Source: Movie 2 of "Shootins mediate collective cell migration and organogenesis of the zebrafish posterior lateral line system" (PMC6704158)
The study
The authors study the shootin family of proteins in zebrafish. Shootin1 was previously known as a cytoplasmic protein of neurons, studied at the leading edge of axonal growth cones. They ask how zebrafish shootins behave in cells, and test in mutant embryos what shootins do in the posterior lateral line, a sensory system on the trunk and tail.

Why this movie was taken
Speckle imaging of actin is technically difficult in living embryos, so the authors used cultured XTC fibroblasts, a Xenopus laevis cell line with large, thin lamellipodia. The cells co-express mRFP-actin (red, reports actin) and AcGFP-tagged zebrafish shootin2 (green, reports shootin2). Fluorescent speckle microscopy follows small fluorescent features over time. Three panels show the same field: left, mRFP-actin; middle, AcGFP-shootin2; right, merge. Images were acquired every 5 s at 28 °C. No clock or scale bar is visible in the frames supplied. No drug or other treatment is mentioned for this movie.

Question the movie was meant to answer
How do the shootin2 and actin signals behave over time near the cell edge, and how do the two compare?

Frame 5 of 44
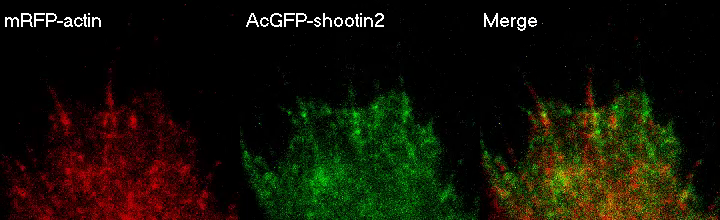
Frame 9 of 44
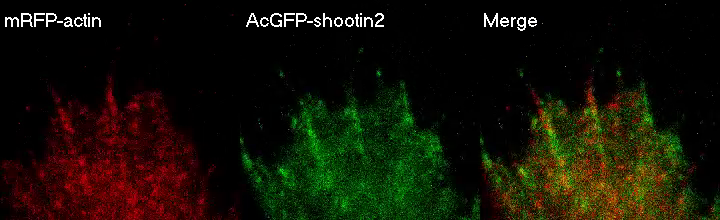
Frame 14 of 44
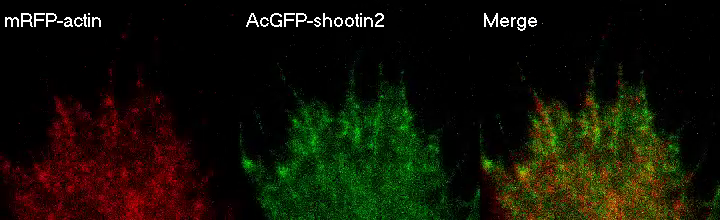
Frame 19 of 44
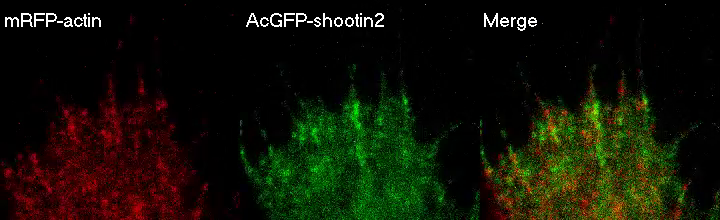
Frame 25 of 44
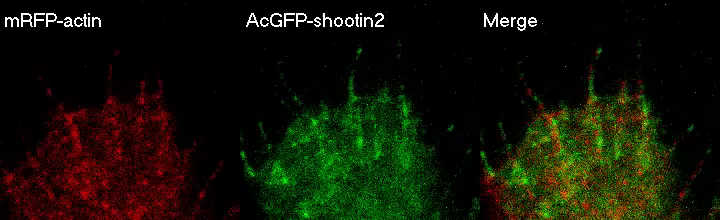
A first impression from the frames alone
Shootin2 loads and empties the same flowing actin root repeatedly, like irregular pulses. Seen: shootin2 makes a bright streak or focus at this root around frames 4, 13, 19-21, 29-31 and 40, with emptier states between them (8, 16, 25, 34), while an actin rib or shaft persists. Earlier notes found about 70% of the actin pattern but only about 20% of the shootin2 pattern retained over 5 s. Inference: shootin2 occupancy is regulated on a timescale of tens of seconds, beyond the supply of filaments. Candidates are local phosphorylation, a PIP3, Rac or Cdc42 pulse at the membrane, or cooperative binding. The intervals are uneven and few, so a true rhythm is unproven. Random exchange with noise could look similar.

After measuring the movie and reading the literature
Shootin2 flickers at one root; pulsing unproven
In one cell, shootin2 really does brighten and dim at the base of one protrusion while actin there stays steady, but most of the change resets within one 5-second frame and comparable flicker occurs elsewhere, so regulated pulses lasting tens of seconds are not shown.

The first reader saw shootin2 repeatedly fill and empty the base of one protrusion while its actin rib stayed, and proposed control over tens of seconds. The decisive tests, a soluble AcGFP control, faster imaging and signalling reporters, cannot be run on these files. What follows concerns one root in one cell, 41 unique frames.

The flicker is there. In an edge-following window, 5 of 9 listed bright frames are clearly bright and 3 of 4 listed empty frames clearly dim, while root actin is unchanged and whole-cell green varies by 2%. The root is never truly empty.

Regulated pulsing is not shown. A pulse lasting tens of seconds should link neighbouring frames. The root correlation is 0.25 at 5 s and 0.01 at 10 s; 22% of ordinary windows reach that first value. No period stands out (p=0.57). Injected pulses of 40% raise memory and variance, but 20% pulses would be missed.

Some measurements speak for the reader. The root fluctuates more than about 98% of 359 ordinary windows, and its negative correlation at 15-20 s is matched by only 0.3% of them. The root was picked because it flickered, the windows overlap, and 0 of 3 other ribs show the dip. I therefore raised the probability of slow loading at this root, but only to about 14%.

A simpler account fits most of the data. Actin kymographs show clean rearward streaks, while shootin2 mostly flickers. Shootin2 pattern retention is 0.41-0.43 of that of actin from 5 to 30 s across this cell, moving rearward with it. One part behaves like the actin pattern; the rest is redrawn within a frame. At the central root the ratio drifts from 0.42 to about 0.3, so weak extra decay is possible there.

What the redrawn part is remains untested. Shootin1 and shootin3, one cell each, retain 0.69 and 0.66 against 0.30. White noise does not close that gap, but slightly blurred noise added to the shootin1 movie does. Fast exchange, diffusion and imaging noise therefore cannot be separated.

The paper reports only equal speeds of shootin2 and actin, and its Fig. 2b kymograph shows varying spots without comment; Fig. 1 and the supplement add nothing on this. The nearest opened work is talin in XTC cells, mostly diffusing with a short-lived flowing part; AIP1 and capping protein exchange faster still. If the fast part is protein, it is a new example of a known behaviour. Low interest without a controlled repeat.

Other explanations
1. Regulated or quasi-regular loading over tens of seconds: about 14% (raised after). For: clear bright frames 4, 19, 20; root CV in the top 1.7%; lag 3-4 dip in the bottom 0.3%; ratio drift at this root. Against: lag-2 about 0, periodogram p=0.57, 0 of 3 other ribs with the dip, root chosen post hoc, no marker imaged.
2. Correlated imaging noise or codec alone, inside the 78% as one of its unseparated sources: cannot be excluded for the cell-wide fast component. Against its being the only cause at the root: larger fluctuation there than in 98% of ordinary windows and bright ribs visible in the images.
3. Fast exchange or diffusion, also inside the 78%: consistent with known actin binders in XTC cells, unmeasured here.
4. Filament supply or lateral rib movement: about 6%. For: the right root follows its actin (r=0.70, lateral contrast). Against at the central root: green-red r=0.05 despite +/-4 px search.
5. Focus or global brightness: about 2%. Whole-cell green CV 2.0%; root red unchanged; local focus untested.

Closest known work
NEAREST: PMC10733299 (opened): single-molecule talin1 in XTC lamellipodia; about 19% in a speckle state, the rest diffusing; flowing speckles leave actin at 0.104 per s. Same: an actin-adhesion clutch with a flowing part and a large mobile part. Differs: talin, with rates measured; here shootin2, in one cell, with no rates. PMC2654150 (opened): AIP1 leaves XTC actin at 1.1 per s; capping protein half-life about 1.2 s. Same: fast exchange on slower actin; differs: protein. PMC5539652 (opened): speckle review, diffusing probes blur. PMC6080949 (opened, keyword passages): shootin1a in netrin guidance; no pulses or lifetimes in those passages. PMC6704158 (opened): same movie, speed only. Left as new: at most a low shootin2 pattern retention in one cell, which correlated noise can also produce. Searches in checks gave no shootin2 pulse report.

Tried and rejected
My earlier wording that flicker occurs 'everywhere' and that noise is excluded because it exceeds white noise was too strong: correlated noise reproduces the retention. Fixed-path contrast traces depend on rib alignment and were replaced. Split halves were not used as a noise floor, because neighbouring pixels are correlated. The lag 3-4 dip was tested across 359 windows: rare, but not accepted as a rhythm because the root was preselected, the periodogram is flat (p=0.57) and 0 of 3 other ribs show it. White-noise pulse simulations give lag-1 near 0.3 when pulses equal the noise in variance, so lag-1 alone does not exclude them.

